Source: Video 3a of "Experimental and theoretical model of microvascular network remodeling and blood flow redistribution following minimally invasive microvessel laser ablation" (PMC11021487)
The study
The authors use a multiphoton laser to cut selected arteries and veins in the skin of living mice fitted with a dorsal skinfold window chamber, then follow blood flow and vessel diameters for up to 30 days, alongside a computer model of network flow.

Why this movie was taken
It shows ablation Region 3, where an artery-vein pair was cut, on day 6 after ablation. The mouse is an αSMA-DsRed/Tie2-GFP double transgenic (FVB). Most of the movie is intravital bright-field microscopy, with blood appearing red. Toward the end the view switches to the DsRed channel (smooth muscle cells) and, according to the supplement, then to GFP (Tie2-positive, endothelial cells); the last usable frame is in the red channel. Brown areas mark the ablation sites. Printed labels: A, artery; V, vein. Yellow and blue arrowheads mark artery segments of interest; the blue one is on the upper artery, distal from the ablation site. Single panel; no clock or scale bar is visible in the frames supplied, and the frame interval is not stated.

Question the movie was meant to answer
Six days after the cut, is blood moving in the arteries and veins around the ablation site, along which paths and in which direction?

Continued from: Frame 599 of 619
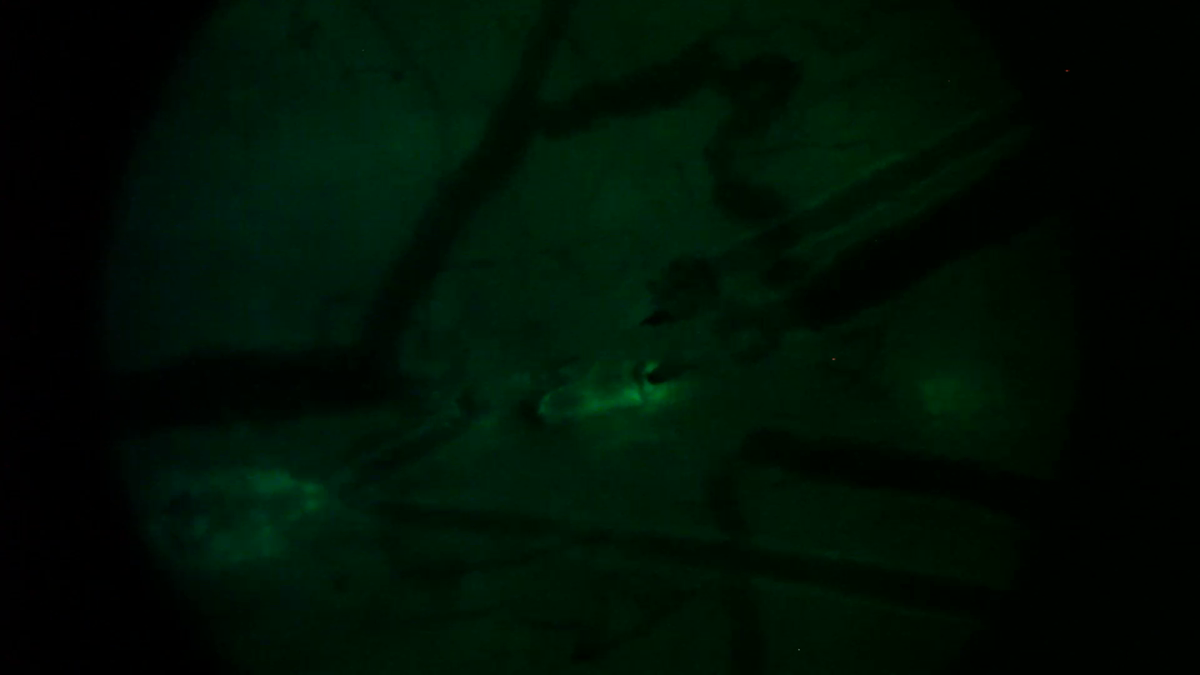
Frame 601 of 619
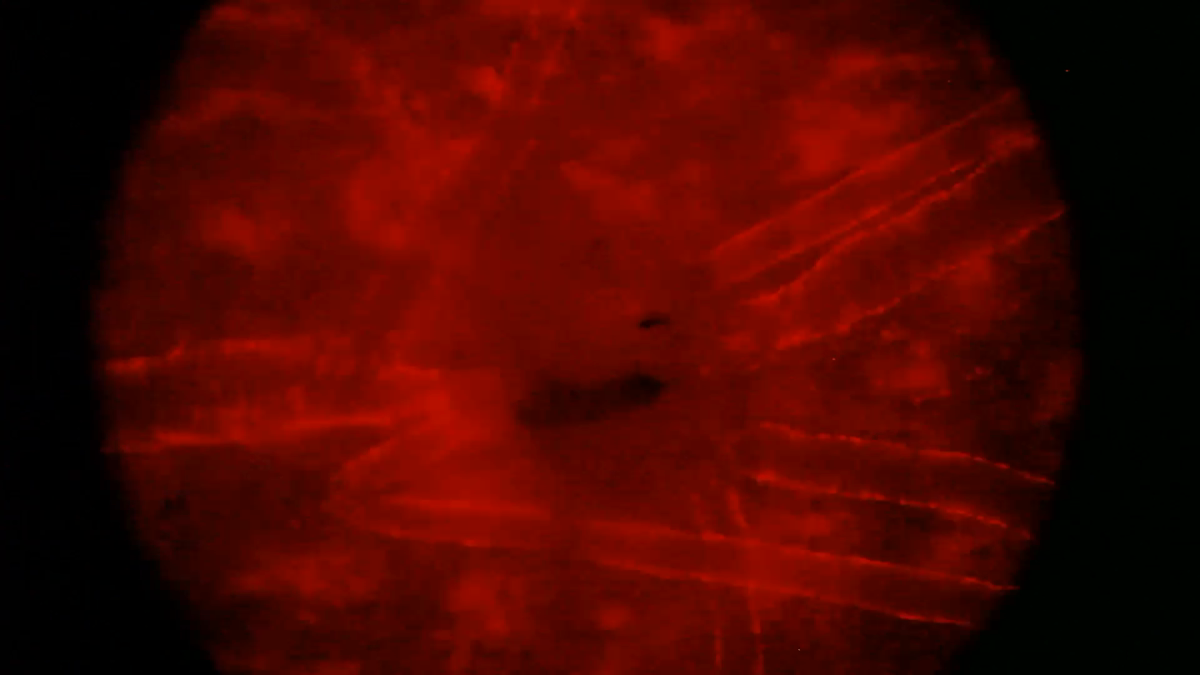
The view now reports αSMA-DsRed, so smooth muscle and related mural cells appear; the change is optical, not a change in the network. Paired bright lines flank the arteries, as expected where the muscle wrap is seen edge-on. They also line the left vein, the right vein almost to its stump and the vein beside the lower artery, so six days on, these trunks keep mural cells up to near the injury. The upper artery keeps its lines too, although its blood was not seen to move.

The muscle lines turn with the lower artery's bend and faintly follow the short limb toward the scar, strengthening its reading as a muscular arterial stump rather than a new vessel. Neither tuft has a clear outline, fitting unmuscled new loops or trapped blood. The twisting detour also lacks distinct lines; it may have sparse muscle, though haze could hide it.

The scar is dark, and no muscled vessel bridges it. This weakens broad autofluorescence as the explanation for its earlier brightness, although brown pigment could absorb this signal.

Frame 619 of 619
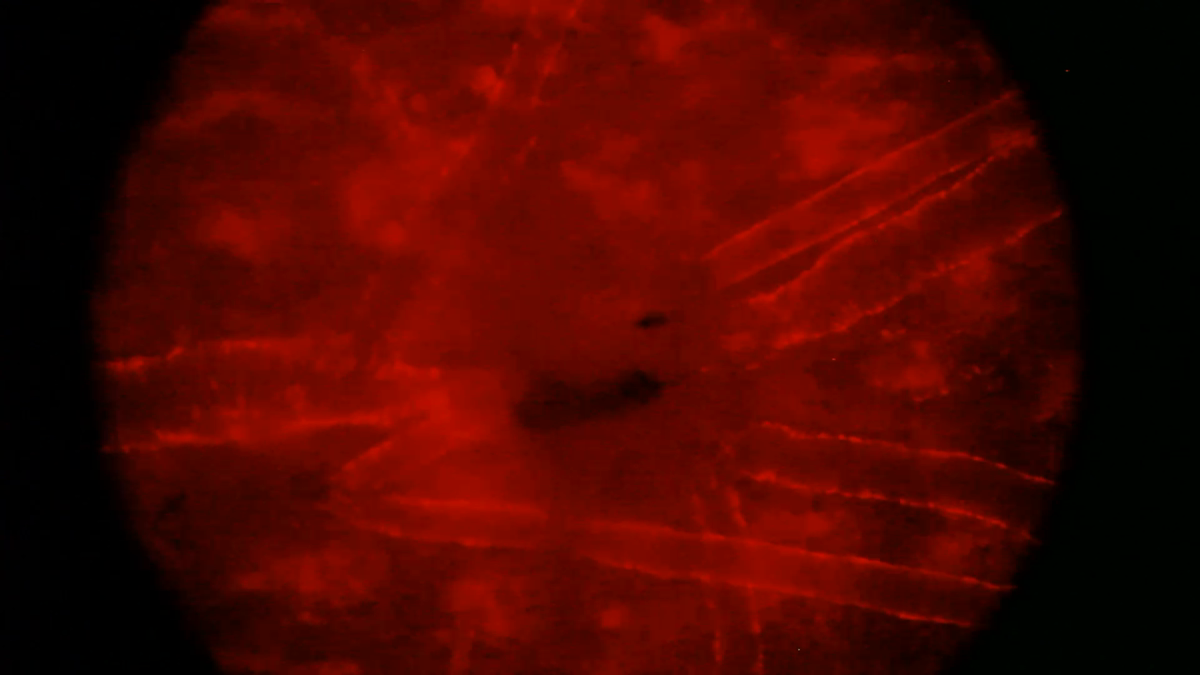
The mural coats and vessel calibres hold steady to the end, with no new muscled link across the scar and no contraction visible. Slightly better focus adds detail. The edge-on walls of the right vein and the vein beside the lower artery look beaded, probably because smooth muscle cells wrap around the vessel and each is seen in cross-section.

Broken paired lines also stand out farther from the scar, along what appears to be the left vein's side branch. This last part of the detour, which passes blood on to the left vein, therefore seems to have a patchy mural coat, perhaps a pre-existing vein taking extra flow rather than a wholly new vessel. The twisting part upstream of it still lacks clear walls. A thin vessel crossing the lower artery has paired lines too, but veins here are also labelled, so it need not be an arteriole.

The artery-vein pair thus remains interrupted, but the bright-field part showed it bypassed: the right vein drains around the gap to the left vein, the lower artery feeds the left arterial stump, and the upper artery stands still.

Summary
Mouse skin arteries deliver blood and veins drain it; cross-links between them can carry detours when a trunk is cut. Throughout this day-6 recording (no clock, so times are frame numbers), the artery-vein pair stays interrupted by a scar, and no vessel visibly remodels, as expected over a short recording. In bright field (frames 1–527), blood moves steadily. The right vein flows toward its stump; the twisting vessel and the left vein's side branch, joined by a stream from another trunk, carry blood on to the left vein, which drains away from the injury. The lower artery flows from its outer end to its bend and into a short limb, probably the refilled stump of the cut artery. The upper artery is full but shows no moving blood. Fluorescence, apparently Tie2-GFP (529–599), shows bright arterial borders and strong scar signal of uncertain origin. αSMA-DsRed (601–619) shows mural cells along the arteries and main veins close to the injury, but no muscled bridge. The detour probably already existed and widened, although this movie cannot show its history.

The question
Yes, blood is moving six days after the cut, but around the gap and not across it. Venous blood runs from the right vein through the twisting detour to the left vein (right vein clearest from frame 157, left vein throughout). Its passage through the tightest bends is inferred, because the blood there is too fast or even to track, and frame 599 shows a pale strip at the join; the paper's day-20 movie of the same region shows one wide, continuous vessel there. Arterial blood in the lower artery runs toward the bend at about one vessel width every ten frames, then along the limb toward the scar. It curls through a small knot, and nearby blood moves back toward the left vein. The vein beside the lower artery flows away from the scar. The upper artery's lumen shows no travelling texture, although flow of half the lower artery's contrast should have been detectable, so it is probably stagnant. The authors' supplement describes rerouted vein flow, reversed flow in the artery segments and stagnation in the upper artery. The directions seen here fit, but "reversed" needs a recording from before the cut.

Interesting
The right vein's mural lines seem to continue faintly past its filled stump toward the scar (619). An empty muscular sleeve may persist after blood is excluded, perhaps guiding regrowth. Confidence is low to moderate, because focus differs between views. Test with a plasma dye, basement-membrane staining and later imaging.

Blood-filled tufts sit at the facing arterial ends, but they differ. Blood moves through the knot on the limb and may return to the left vein by a short loop, whereas the upper artery's tuft and the paler, ring-like one near the right vein's stump show no travelling blood (157–469). A pressure difference may open loops only on the side that still has a supply. Confidence is moderate for flow at the knot, low for the identity of the others. Test with injected lectin, endothelial proliferation labelling and red-cell tracking.

The twisting detour carries the right vein's blood yet lacks the clear mural lines of the main veins (619). It could be enlarging faster than it gains muscle, or haze may hide its wall. Confidence is low. Test with depth-resolved imaging of αSMA, a pericyte marker and endothelium from before ablation to day 30, with flow measurements.

